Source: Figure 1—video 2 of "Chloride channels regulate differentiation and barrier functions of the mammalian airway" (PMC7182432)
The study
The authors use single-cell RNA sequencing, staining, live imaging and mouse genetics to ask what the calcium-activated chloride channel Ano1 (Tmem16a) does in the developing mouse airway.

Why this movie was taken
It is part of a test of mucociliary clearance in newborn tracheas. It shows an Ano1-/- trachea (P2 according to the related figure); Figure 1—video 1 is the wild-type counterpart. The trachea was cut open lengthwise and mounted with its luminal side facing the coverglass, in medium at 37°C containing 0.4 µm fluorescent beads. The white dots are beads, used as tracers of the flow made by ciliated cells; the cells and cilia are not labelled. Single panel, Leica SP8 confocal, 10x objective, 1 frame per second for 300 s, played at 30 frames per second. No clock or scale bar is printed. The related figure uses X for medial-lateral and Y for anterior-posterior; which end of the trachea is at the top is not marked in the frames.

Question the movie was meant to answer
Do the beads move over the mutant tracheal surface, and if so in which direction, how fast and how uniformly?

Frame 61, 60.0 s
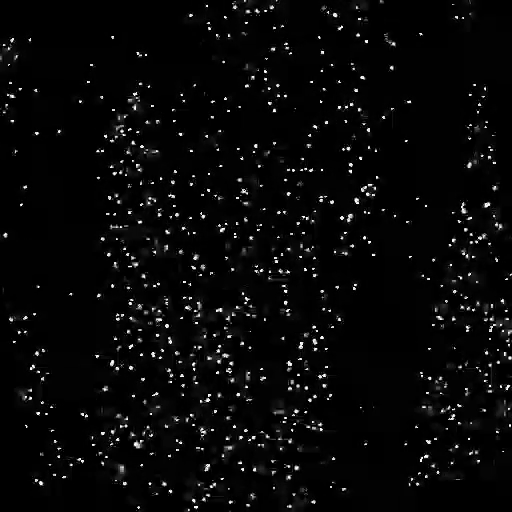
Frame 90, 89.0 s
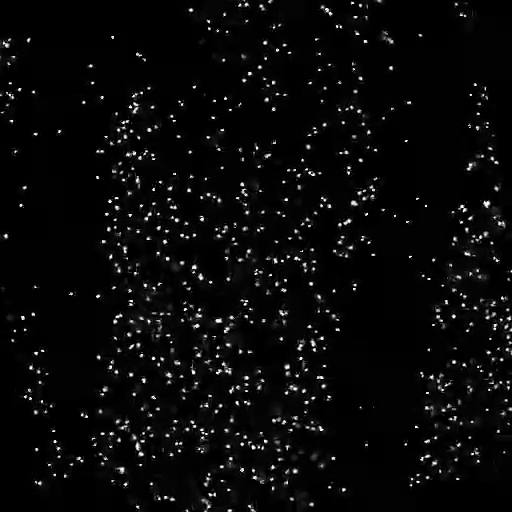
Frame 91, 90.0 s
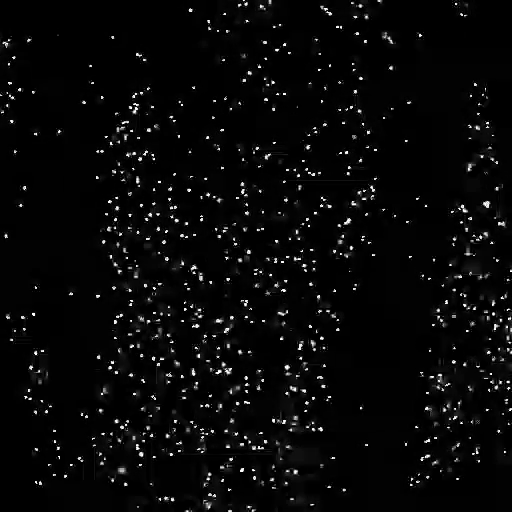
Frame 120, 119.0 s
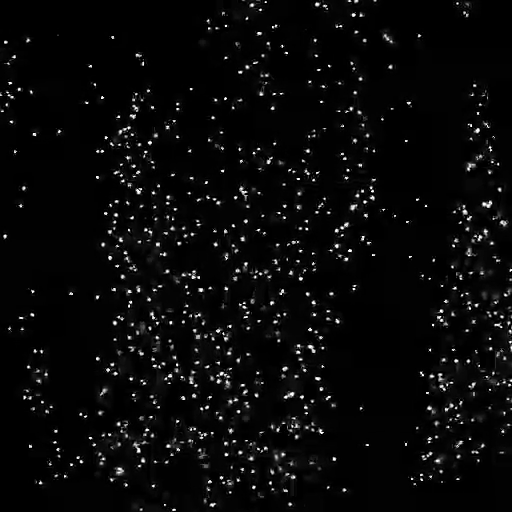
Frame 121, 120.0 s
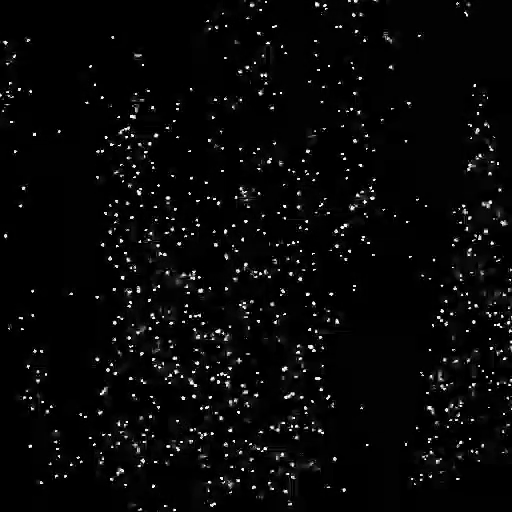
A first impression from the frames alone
A bead-free oval opens where the surface load divides and is not refilled. Seen: beads are scattered across this area at the start. Its core is empty by about 90 s, and the gap keeps widening to the end. Beads beyond it drift weakly one way and most of the band creeps the other way, while several beads on its border stay put. Established: if material diverges at one level, the layer must be stretching or new material must enter from above, below or the sides. Inference: whatever enters carries no beads. This could be an opening mucus sheet, bead-free liquid or mucus secreted locally by epithelium or glands, or tissue rising into contact with the coverglass. A local secretory source that persists without Ano1 would be new, but this is a guess. The wild-type flow also starts from a nearly still end, so the still zone alone is not a mutant trait.

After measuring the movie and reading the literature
Diverging bead flow slowly widens a gap
In one newborn mouse trachea lacking the chloride channel Ano1, tracer beads drift apart in two directions and slowly widen a gap that was partly there at the start; the measured drift is enough to account for it, so no hidden bead-free secretion is needed.

The first reader saw a bead-free oval open where the flow over an Ano1-/- trachea divides, and wondered whether bead-free mucus or liquid enters there. The decisive tests, a z-stack, a mucin label or a block of secretion, cannot be run on this movie. What can be tested is whether bead motion alone is enough, and it is.

What the pixels show, in one movie of one mutant. Beads in the box around the oval fall from 31 to 17, and the largest empty circle grows from 22.5 to 31.3 px. Beads above drift weakly up, those below drift down, and the zone between is nearly still. Areas bounded by beads followed throughout expand 1.37-fold around the gap, shrink to 0.71 mid-band and balance to 0.98 overall. Four parts of the description need narrowing. Part of the oval was already empty in frame 1, which is ordinary for that density (P=0.34). Of 16 starting box beads followed to the end, only 1 stayed within 5 px. New tracks do begin in the box at the usual rate per bead, though some may be blinking. Other gaps open in the same band, one of them larger.

What explains it. Carrying the starting beads through the measured flow predicts 18 beads left in the box, against 17 seen. When the flow is taken from half of the tracks and applied to the other half, the predicted hole is 37.9 px, observed 36.9, and 27.8 without flow; flow did better in 23 of 30 splits. Across 35 windows of the band, predicted and observed bead changes agree (rho 0.70). Against this, a simpler comparison of local divergence with density change was not significant in either movie, and 7 of 30 splits favoured no flow. The stretching runs along the long axis with no sideways outflow, which suits a dividing line better than a local spring. Why the flow divides, and what fills the space between beads, remain untested.

Control. The wild-type movie flows one way across its field and its largest band hole stays near 19 px. It has no divide, so it does not test one, and there is no second mutant movie.

The paper. It reports minimal and sometimes reversed mutant flow, and Figure 1C draws arrows pointing apart with a slow notch between the arms of a V. Only the bead thinning is unmentioned. The related bead-flow papers opened show no such gap in the passages read. I judge it an ordinary by-product of a flow pattern already plotted, and of low interest.

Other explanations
(1) Local source of bead-free mucus or liquid (the reader's lead guess). For: if beads mark a thick incompressible layer, in-plane stretching needs input from somewhere. Against: only Y stretches (dVx/dx about 0 or slightly negative), as along a dividing line and unlike a point spring; whole-band area is conserved (0.98), stretching here offset mid-band. Cannot be excluded: the carriage test shows how beads move, not what replaces them, and inflow could equally come from the medium. Needed tests (z-stack, mucin label, secretion block) cannot be run. About 4%.
(2) Tissue rising to the glass, or a fold out of focus. For: the paper's DIC of a mutant trachea looks irregular. Against: the 16 of 31 starting beads that can be followed to the end are displaced rather than lost. The other 15 cannot be followed, so this remains possible, mostly for the gap already present in frame 1. About 5%.
(3) Beads lost by z-drift, bleaching or tracking failure. For: 15 of 31 tracks end early; 6 unexplained ends in the box. Against: the same measure gives 75 in mid-band with no void, and total beads fall only 852 to 775; predicted box count without loss, 18, matches 17. About 3%.
(4) Chance gap with no flow effect: P=0.01 locally, 0.045 over the band. About 1%.

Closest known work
Nearest: PMC7182432 (source, opened): same experiment; plots the opposing flow and slow notch. What is left as new is only the bead thinning at the divide, an expected by-product. PMC8008965 (opened): beads over flattened mouse tracheas, flow speed and direction coordination, deficient in nNOS mutants; no gap in the passages read. PMC7017332 (opened): beads over mouse third-ventricle explants show straight, bent and whirling cilia flows that subdivide the volume; other tissue, no gap in the passages read. PMC12779159 (opened): simulated cilia transport and vertical mixing; no depletion at a divide in the passages read. PMC11092836 (opened): cilia coverage and beat order predict clearance directionality; no gap. PMC5510807 and PMC9513604 (opened, no useful match). PMC6859295, PMC10206426 (not opened, abstracts only): TMEM16A in mucus production and release, not flow pattern.

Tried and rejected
Local divergence against box density change: not significant in either movie; carrying beads through the whole field did predict density change. Track-birth rate as a test of vertical supply: inconclusive because of blinking and relinking; a looser count without relink correction gives 20 starts and 18 ends in the box. High-diffusion control in a check was started from the wrong (final) beads; rerun from the start beads in a check, where the no-flow hole stays 18-24 px even at D=0.25 px2/s. Area swept by 11-px discs saturated and was uninformative. Background inside the void is compression blocks only. No printed scale, so lengths are in pixels. A search on Tmem16a tracheal cartilage found nothing relevant.

